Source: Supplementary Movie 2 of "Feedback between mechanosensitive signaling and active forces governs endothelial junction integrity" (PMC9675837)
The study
The authors combine a chemo-mechanical model with live imaging and electron microscopy of cultured human umbilical vein endothelial cells (HUVECs) to study how cell-cell junctions are maintained and remodelled, and what RhoA-linked contractility and Rac1-linked actin polymerization do in this. Some other movies use drugs.

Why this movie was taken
It is one of two control movies of the basic behaviour of junctions. The supplement labels it only as a control ("contr"); whether the cells were untreated or received vehicle is not stated (in drug experiments, vehicle or drug was added between the 9th and 10th frames). HUVECs on collagen-coated glass express GFP-VE-cadherin (green, the adhesion protein of adherens junctions) and F-tractin (red, reporter of F-actin). Single panel, single-slice spinning-disk confocal, one frame per minute, printed clock 0 to 60 min, scale bar 5 µm. White arrows are drawn on some frames; their meaning is not explained.

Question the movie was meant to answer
How do VE-cadherin and F-actin at the border between neighbouring endothelial cells behave over an hour without inhibitor, and does cell-cell contact change?

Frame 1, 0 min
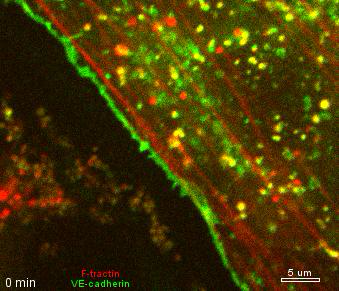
Endothelial cells seal a vessel's lining by joining VE-cadherin molecules across the border. Inside each cell, catenins couple this adhesion to actin. RhoA-driven myosin tension on actin bundles can reinforce or pull on the junction, while Rac1-driven branched actin pushes membrane toward the neighbour and can renew contact. The movie asks how these activities balance over an hour without inhibitor.

At the start the junction looks intact and fairly linear: VE-cadherin forms a nearly unbroken line along the border, with a few thickened patches and short spikes pointing toward the neighbour. Near its upper end a thin VE-cadherin strand runs inward across the outer actin bundle to a granule. Actin bundles run parallel to the border just inside the bright cell, very close in places and separated by a thin strip in others, an arrangement that suggests a tensed but stable edge, though tension is not measured here. More stress fibres cross the cell in roughly the same direction.

The other side is almost dark but holds faint granules and a weak, even haze right up to the junction, so a neighbour that expresses little or no reporter probably lies there, its own VE-cadherin unseen. We are therefore mostly watching one cell's half of the contact. The many puncta inside the bright cell are probably vesicles, some carrying VE-cadherin; those bright in both channels may be lysosomes or autofluorescent granules.

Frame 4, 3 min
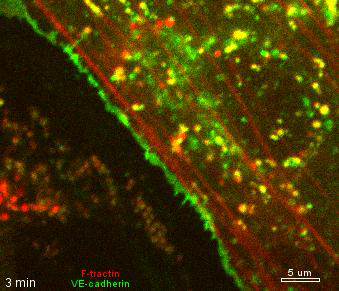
The cell begins to push out over its neighbour at one spot while the rest of its border holds. At the far upper end of the visible junction, a broad sheet carrying diffuse VE-cadherin and weak F-tractin signal is barely seen at 1 min, clear at 2 min and larger at 3 min, beyond the former edge. Its speed and shape suggest a lamellipodium driven by branched actin, which in other endothelial work is Rac1- and Arp2/3-dependent and lays down new VE-cadherin where membranes overlap. A protrusion from an unseen part of the border could look the same.

Elsewhere the VE-cadherin line becomes more jagged and clustered, with short spikes toward the neighbour, most obvious in the lower half. VE-cadherin is probably being regrouped locally, perhaps by small protrusions or by pulling from both cells. The parallel actin bundles barely move and no gap opens, so adhesion remodels against a steady cytoskeletal frame. Vesicles shuffle inside the cell, but none can be followed to the junction.

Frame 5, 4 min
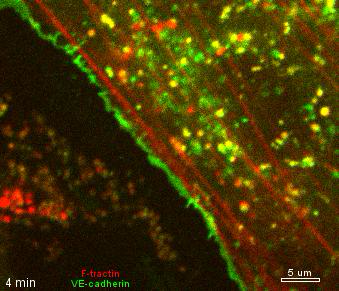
The cell now draws back or consolidates the protrusion it made a minute ago. At the far upper end of the junction, the broad sheet of diffuse VE-cadherin has shrunk to a narrower, brighter band along its edge, and the area it covered is dark again. Such a short life fits a small lamellipodium whose branched actin stops pushing; the VE-cadherin left behind may be clustering into adhesion with the unseen neighbour, or may simply be gathered as membrane folds back.

Just below, the VE-cadherin line loosens into small loops, beside the thin inward strand that has crossed the outer actin bundle to a granule since the start. The loops could be a local overlap being reorganised or a point where actin pulls on the junction; one frame cannot tell. The strand's persistence makes it a stable fold, tubule or attachment rather than something made this minute. In the lower half, VE-cadherin is smoother and fewer spikes remain, so the jaggedness at 3 min was largely transient. The actin bundles hold their place and no obvious gap opens. Granules also shift on the dark side, supporting a living neighbour there.

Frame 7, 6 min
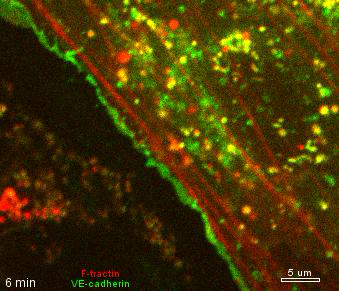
The cell pushes out again where its first protrusion shrank back. By 6 min a broad sheet of diffuse VE-cadherin has regrown at the far upper end of the junction, after only slight widening at 5 min. Two outgrowths about three minutes apart suggest a local site of repeated lamellipodial activity, probably driven by branched actin, though F-tractin is too faint there to show it. A smaller swelling in the lower half at 5 min narrows to a compact VE-cadherin line by 6 min, as expected if brief overlaps form and then condense or retract.

Below the upper sheet, the inward VE-cadherin strand begins to change. At 5 min it still crosses the actin bundle to its granule, as it has since the start; by 6 min it is shorter and ends in a bright node against the bundle. It may be a tethered membrane fold, an actin-linked attachment or a tubule being internalised. The parallel bundles stay put and no clear gap opens, so remodelling remains local.

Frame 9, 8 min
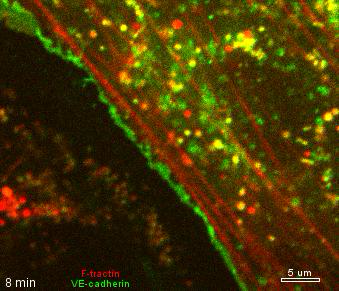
The cell resolves one irregular spot on its border while holding the protrusion above it. The VE-cadherin strand that reached the actin bundle is still there at 7 min, among small loops, but by 8 min strand and node are gone and VE-cadherin follows the border more simply. The link was therefore temporary: the fold may have flattened, the actin attachment released, or the strand been internalised, though no vesicle can be seen leaving.

Just below, where the VE-cadherin line is thin and broken, a small ring at 7 min gives way to short branched spikes toward the neighbour at 8 min. These could be fine protrusions re-exploring the contact or strands stretched between the cells. The upper sheet persists with brighter VE-cadherin strands, so this second outgrowth has not promptly retracted like the first. The lower junction becomes narrower and smoother, beside steady actin bundles, with no clear gap. A faint fibre across the border supports a weakly labelled neighbour.

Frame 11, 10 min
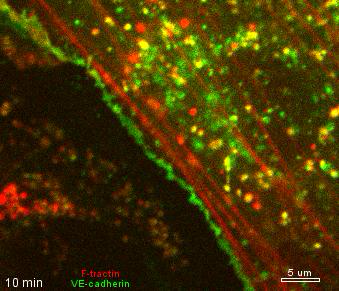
The cell mends a weak stretch of its border while the contact above it is rearranged. At 9 min the VE-cadherin line beside the branched spikes is fragmented, with a short break; by 10 min a continuous, kinked line runs through it close to the actin bundle. VE-cadherin has probably regrouped there from neighbouring membrane, since one minute is short for new synthesis. The spikes are gone, so they were temporary, and no clear opening between the cells is seen.

Above, the diffuse VE-cadherin sheet, still broad at 9 min, condenses into a narrower band with overlapping F-tractin. Beyond it, an F-tractin area with blotchy granules and a defined edge appears, starting as a small spot at 9 min. Its F-tractin level is close to that of the bright cell's own thin margin and several times the neighbour's, so it is most likely the same cell's actin-rich protrusion advancing beyond its VE-cadherin; another labelled cell entering from above cannot be excluded. A slight focus change could add to it, and the whole field shifts by nearly 1 µm. If vehicle was added, that fell between 8 and 9 min, but one cell cannot link it to these changes. The parallel actin bundles persist.

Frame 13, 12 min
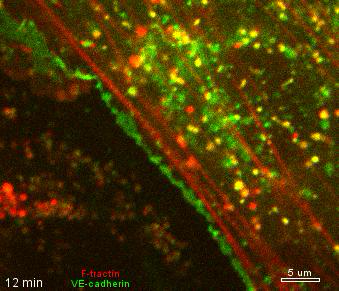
The cell spreads a third VE-cadherin sheet at the restless upper end of its junction, this time behind an advancing F-tractin lobe. At 11 min VE-cadherin there is still a narrow, jagged band. By 12 min it is broad and diffuse, with little overlapping F-tractin. Meanwhile the F-tractin area with granules extends a few micrometres along the border, so real spreading now looks more likely than a focus change alone. It stays much brighter than the neighbour, which again points to the bright cell's own membrane. The sheet then covers part of where that area lay, as expected if protruding membrane slides over or under the neighbour and VE-cadherin fills the overlap; in other endothelial work, such VE-cadherin plaques form where junction-associated lamellipodia overlap the adjacent cell (PMC7815704).

Where this region meets the mended stretch, the VE-cadherin line bends sharply against the actin bundle, perhaps a pulling point. Just below, a patch of VE-cadherin widens over both minutes, probably a smaller overlap. The lower junction and parallel bundles hold, with no clear gap.

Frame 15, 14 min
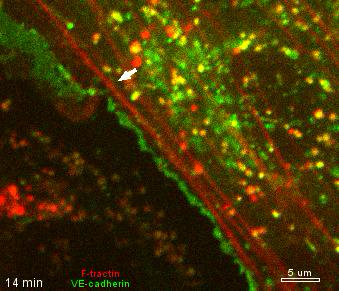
The contact zone now grows along the border as the membrane beside it advances. The diffuse VE-cadherin sheet at the upper end widens and reaches further down, and its sharp junction with the linear contact shifts the same way by roughly 2 µm, more than the small drift of the field. Just ahead of it, the F-tractin area becomes a smooth, rounded lobe with a slightly brighter rim at 14 min, as expected of an active lamellipodium. The actin leads and the VE-cadherin follows, which supports membrane overlap being filled with adhesion. F-tractin-bearing cytoplasm occupies the strip between the actin bundle and the sheet, so the bright cell's own margin has moved outward, and the lobe is most likely its leading edge; a protrusion from another labelled cell is less likely.

At the corner, near the arrow, VE-cadherin is thin and interrupted at 14 min, so adhesion there may be in transition; no opening can be confirmed. Below, the wider patch narrows and the VE-cadherin line turns jagged again. The parallel actin bundles persist.

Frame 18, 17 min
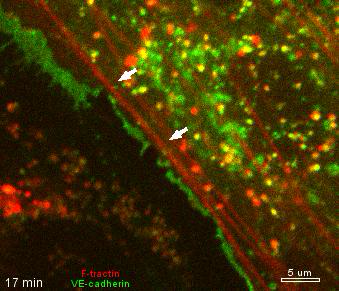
The cell fills the lobe's territory with adhesion protein, then condenses that contact as VE-cadherin thins out further along the border. By 15 min the F-tractin lobe has almost vanished and the VE-cadherin sheet spreads over its place, becoming denser there at 16 min. This strengthens the idea that actin leads and VE-cadherin follows as membranes overlap. By 17 min the sheet is narrower and brighter, with a fringe of fine spikes toward the dark side, as expected when pushing stops and the overlap shrinks or consolidates; the spikes may be retraction fibres or filopodia.

At the corner VE-cadherin remains interrupted. A second break develops beside the lower arrow: the line thins at 15 min, then separates at 16 to 17 min into a hooked end and a small loop. The arrows therefore probably mark such interruptions. Local pulling or VE-cadherin regrouping could cause them, but with the neighbour's VE-cadherin unseen, neither break proves an opening. The parallel actin bundles persist, and the lower junction becomes smoother again.

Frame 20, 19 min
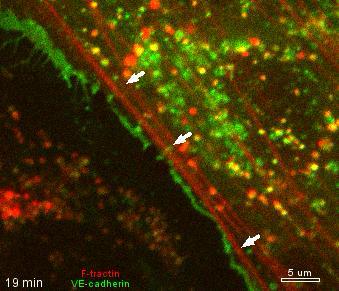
The overlap at the upper end of the junction keeps shrinking, and the withdrawing membrane leaves fine strands behind. The VE-cadherin sheet becomes narrower and brighter, its lower tip draws back by 2 to 3 µm, and its spikes lengthen across the ground it covered. Retraction fibres, still held by adhesion to the neighbour or substrate, now seem likelier than new filopodia. VE-cadherin is probably being concentrated as membrane area falls, though some may be internalised.

At the corner, the sheet's end splits into branched strands and an isolated VE-cadherin cluster by 19 min, so the first interruption persists. At the second, the small loop shrinks to faint remnants but the line has not rejoined. A third arrow appears at 18 min in the lower junction, where the line is thin and kinked by 19 min, which loosely fits arrows marking weak adhesion. The parallel actin bundles still hold, and no opening can be confirmed.

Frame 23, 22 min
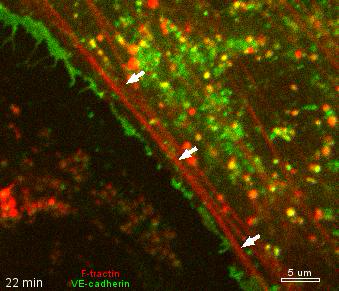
The linear junction breaks up into separate stretches of VE-cadherin along the lower border, while adhesion at the upper corner partly reconnects. At the second interruption the remaining VE-cadherin is reduced to small clusters and the line below pulls back by about 1 to 2 µm. Its arrow shifts the same way, which strengthens the idea that arrows mark such breaks. Between the second and third arrows, VE-cadherin broadens into a loose band at 20 to 21 min, then becomes patchy and dimmer. At the third, a small loop at 20 min gives way to a clear break by 21 min that remains at 22 min. VE-cadherin is probably dispersing or clustering as local adhesion weakens; internalisation is possible.

Near the first arrow, the branched strands merge into a thin, nearly continuous chain leading toward the linear contact. The narrow upper sheet keeps its fringe of fine strands. The parallel actin bundles persist beside both losses and repair, so losing VE-cadherin here does not require the bundles to collapse. No opening between the cells can be confirmed.

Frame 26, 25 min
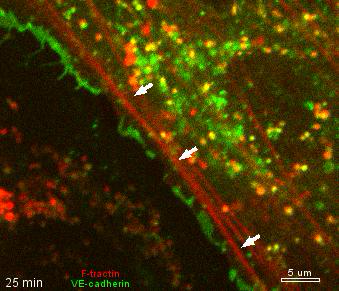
The upper part of the junction consolidates while the linear part below keeps splitting into islands. The branched chain near the first arrow becomes a smooth, continuous VE-cadherin line by 25 min, ending abruptly against the actin bundle. The sheet above it narrows further and its fringe thins, so retraction is probably finishing and gathering VE-cadherin into compact adhesion.

That line no longer connects onward, so the partial reconnection at 22 min did not last. The thin strand below it loosens into a faint loop at 23 to 24 min, then leaves only a hooked end and faint traces by 25 min, and the first arrow moves along with the break. The next stretch also sheds a separate cluster near the second arrow. Below this, a loose band rounds into a broader patch, possibly a small overlap, while the third break remains.

VE-cadherin is probably being drawn into clusters, though internalisation could contribute. At the first two breaks, small notches of about 2 to 3 µm² become darker than the neighbour's faint haze by 24 to 25 min. They are probably the first small openings between the cells, although one optical slice cannot exclude thin membrane out of focus. The parallel actin bundles persist beside them.

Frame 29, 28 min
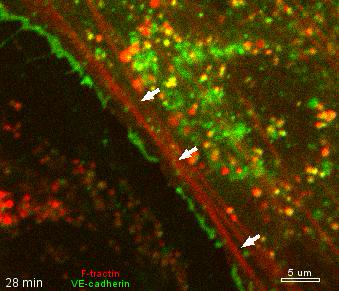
The cell now tidies its broken junction into fewer, more compact stretches of VE-cadherin without closing the main breaks. Between the first and second arrows, the faint loop shortens and the separate cluster joins the stretch above it by 27 to 28 min, leaving one smooth strand with a curled end. Below the second arrow, the broad patch narrows and merges with its neighbours into a thin, nearly continuous line. If the patch was a small overlap, it probably shrank as its VE-cadherin condensed.

The upper line becomes spiky and branched at 26 to 27 min, then gathers into a bright node at 28 min with a dimmer tail toward the first break. Most of the fringe is gone; the few long, straight strands left suit retraction fibres.

The VE-cadherin gaps at the arrows remain a few micrometres long beside persistent parallel actin bundles. The dark notch at the first break shrinks to about 1 µm², while the one at the second stays at about 2 to 3 µm². Small openings therefore seem to narrow and persist independently, and local merging of VE-cadherin does not restore the whole contact.

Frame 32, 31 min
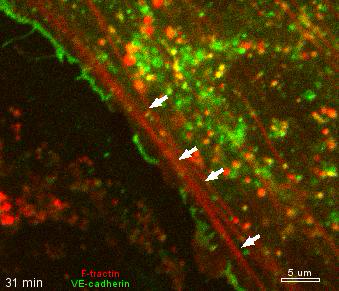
The cell begins to push out actin-rich membrane where its lower junction has lost VE-cadherin. Beside the third break, a faint F-tractin bulge appears by 29 min and grows over two minutes into a lobe a few micrometres wide, reaching past the VE-cadherin line. This is probably a lamellipodium driven by branched actin, and its continuity with the margin beside the bundle makes the bright cell its likely owner. It fits other endothelial work, in which a local fall in VE-cadherin triggers junction-associated lamellipodia (PMC7815704), but one example cannot show cause.

As the lobe spreads, the adjoining VE-cadherin line, still compact at 29 min, loosens into a dim mesh over it by 31 min, probably redistributing across overlapping membrane. The upper end of this stretch also thins into dots, and a new arrow appears there.

Higher up, the bright node disperses and the dim tail strengthens into a spiky strand, while the isolated middle strand shortens slightly. At the first break the dark area beside the bundle enlarges to about 5 µm², so an opening between the cells is now likely there. The second break's dark area is smaller by 31 min, so the openings change independently.

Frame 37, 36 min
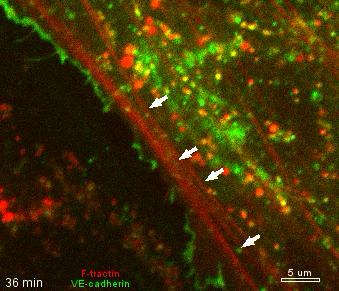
The cell's actin-rich lobe at the lower junction carries its VE-cadherin outward, then that adhesion condenses into a new border, while true gaps widen higher up. The mesh over the lobe spreads into a diffuse patch at 32 to 34 min, then narrows by 36 min into a kinked strand with one thicker part, about 1.5 to 2 µm further from the actin bundle than at 31 min. F-tractin fills the space behind it. Protrusion, overlap and then condensation fit a lamellipodium, probably Rac1-driven, remaking contact. Below the third break, the line also moves outward and branches, narrowing the VE-cadherin gap without closing it.

Elsewhere the outcome differs. At the first break a rounded area darker than the neighbour's haze grows to about 8 µm², and a second, of about 3 to 4 µm², lies below the middle strand. These are most likely openings where the cells have parted; similar but larger gaps open at the border in the study's other control movie. The middle strand between them shortens and breaks into beads from 33 min, as expected if unsupported adhesion disperses or is internalised.

Higher up, the spiky strand joins the upper line as a thin, nearly continuous contact. Mid-border, actin strands that were separate earlier have merged into one broad bundle, which may concentrate pulling beside the gaps.

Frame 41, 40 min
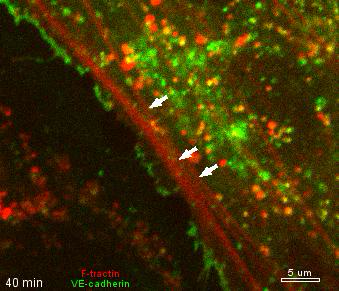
The cell now repairs its third break as the lower lobe draws back, and fills one opening with new actin-rich membrane while two others enlarge. At the third break, the kinked strand and the branched patch meet at 38 min, then form a continuous, spiky VE-cadherin line by 39 to 40 min, about 2 µm nearer the actin bundle. Protrusion followed by withdrawal has therefore gathered adhesion across this break. The arrow there disappears at 39 min, further support for arrows marking breaks.

The beaded middle strand does not simply disperse. Small F-tractin lobes swell beyond the bundle at its lower end from 37 min, and the dark opening there vanishes as they enter it; VE-cadherin then follows their outer edge and hooks back toward the bundle by 40 min. This second case of actin leading adhesion suggests lamellipodial closure of a gap.

On either side, contact is still being lost. The opening at the first break reaches about 10 µm², and another below the repaired strand grows from about 1 to 7 µm². Higher up, the thin contact splits and its lower part opens into a loop, so loss and repair continue beside the persistent bundle.

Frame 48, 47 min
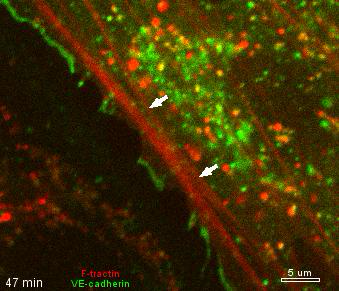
The cell condenses its remaining VE-cadherin into smoother, separate strands while openings between them widen, and part of its earlier repair comes undone. In the middle, adhesion still outlines the F-tractin lobe at 41 min. It gathers into a continuous, kinked strand by 44 min, then becomes shorter and thicker at its lower end, with faint F-tractin behind it. The arrow there has gone by 43 min, as expected if it marked an interruption now closed.

Above and below this strand, rounded areas clearly darker than the neighbour's haze each reach about 10 to 14 µm², and a third, of about 2 to 5 µm², opens higher up beside the loop. Their smooth curved outlines, held apart by the VE-cadherin strands, are what gaps between tethered cell margins should look like. The upper two lie beside a bundle that mid-border is now a single thick band, so pulling by this cell may help to open them, though tension is not measured.

The lower line, continuous at 40 min, sends out branched spikes at 41 to 42 min, then thins and splits into short pieces by 47 min. Its repair was therefore temporary, perhaps because adhesion was pulled apart or not stabilised. The upper line loses its spikes and ends in a hook, while the loop below it becomes more compact and stays separate.

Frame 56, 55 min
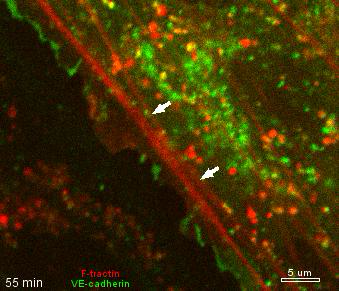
The cell closes its largest opening by pushing actin-rich membrane into it, beside the upper arrow. Until 54 min a gap of roughly 11 to 16 µm² lies there, with a faint F-tractin fringe at its upper side from about 50 min. Then, within about a minute, a broad F-tractin lobe with a defined edge fills it, reaching about 5 µm from the bundle by 55 min. A smaller gap above, beside the VE-cadherin loop, nearly vanishes too, and the loop becomes diffuse and dim. This is again a lobe where VE-cadherin is sparse, which supports protrusion being favoured there, probably through Rac1-driven branched actin. No continuous VE-cadherin line has followed yet, so the space is covered before adhesion is shown to be restored.

Just below, the middle strand beads from about 51 min and is reduced to small clusters by 55 min, so its earlier consolidation did not last. The gap below it, of roughly 12 µm², is still open. The lowest VE-cadherin piece instead widens from 50 min into a diffuse sheet, probably another membrane overlap. The upper line turns wavy and spiky, its end hooking toward the bundle.

The thick bundle persists throughout, so a cell with strong border actin can still both part from its neighbour and protrude across the opening.

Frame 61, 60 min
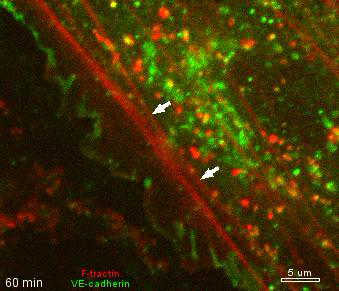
The cell now covers its remaining opening and rebuilds contact along its new margin, actin first and VE-cadherin second. The lobe by the upper arrow spreads to about 7 µm from the bundle at 56 to 57 min with F-tractin at its rim. VE-cadherin appears along that rim from 57 to 58 min, and by 60 min a faint, winding, nearly continuous chain leads from the upper line around the lobe to a bright cluster, up to about 6 µm from the bundle. VE-cadherin is probably engaging the unseen neighbour where membranes overlap.

A second F-tractin lobe grows by the lower arrow from 56 to 58 min, and the gap there disappears by 57 to 58 min. By 60 min a thin, partly VE-cadherin-positive edge curves from the cluster toward the lower strands. The arrows stay for a few minutes as these gaps fill, so they may mark sites of protrusive repair as well as breaks.

Over the hour, adhesion broke up, gaps opened and grew beside a thickening actin bundle, and actin-rich lobes then closed them. This fits local, probably Rac1-driven protrusion restoring contact; neither Rac1 activity nor barrier leak was measured. The last VE-cadherin line is weak, and earlier repairs did not last.

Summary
Endothelial cells hold a border together through VE-cadherin coupled to actin. Contractile bundles, typically RhoA-driven, tense or pull the contact, while branched actin, typically Rac1-driven, pushes membrane over the neighbour and can renew it. At 0 min this cell had a nearly unbroken, fairly linear VE-cadherin junction beside parallel actin bundles. From 2 to 17 min its upper end repeatedly spread VE-cadherin sheets that condensed or withdrew, leaving fine strands by 19 min. From about 14 min the linear part broke up, and by 25 min it was a row of islands. Small areas darker than the neighbour's faint haze, most likely openings between the cells, appeared at the breaks from about 24 min. Some closed, but two grew to over 10 µm² by 42 to 50 min. Actin-rich lobes appeared where VE-cadherin was sparse: beside the lower break at 29 to 31 min, in a small opening mid-border at 37 to 38 min, and in the large gaps at 55 to 58 min, which they filled within a few minutes. VE-cadherin followed at lobe edges. At 60 min no gap was visible, and a weak, winding VE-cadherin chain ran up to about 6 µm from the bundle.

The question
The movie largely answers it. Without inhibitor, VE-cadherin is continually lost, clustered and rebuilt, and cell-cell contact does change: the cells locally part and rejoin. Compare the sealed border at 0 to 12 min with the rounded gaps at 42 to 54 min and their closure at 55 to 58 min. F-tractin lobes precede new VE-cadherin at 31 to 36, 37 to 40 and 55 to 60 min, which fits protrusion restoring adhesion, as described for junction-associated lamellipodia (PMC7815704). The study's other control movie shows similar, larger gaps entered by actin-rich lobes. In a CK-666 movie, gaps that opened after the Arp2/3 inhibitor was added stayed open, consistent with closure needing branched actin. The neighbour's VE-cadherin is unseen and only one optical slice was imaged, so thin membrane across a gap cannot be excluded. Rac1, RhoA and leak were not measured, and this is one junction.

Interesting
First, border VE-cadherin signal falls by well over half by 54 min, while signal inside the cell falls by only a few per cent and its vesicles do not become more clustered. General bleaching is therefore unlikely to explain the loss. Internalisation, spreading into dim membrane, or movement out of focus could. Surface antibody labelling or photoconvertible VE-cadherin would test it.

Second, separate actin strands merge mid-border into a single thick bundle between about 20 and 45 min, as VE-cadherin breaks up and gaps grow beside them. Growing tension might part the cells, or lost adhesion might let filaments merge. The coincidence is clear; the cause is not. Laser cutting of the bundle, or a myosin light chain reporter, would help.

Third, repairs differ in durability: the lower line failed within minutes of closing, and a new gap grew just above it. Catenin recruitment or the neighbour's response may decide whether new adhesion lasts. The failure is clear, the explanation a guess. Mosaic cultures with differently tagged VE-cadherin, plus labelled α-catenin or vinculin, would test it.

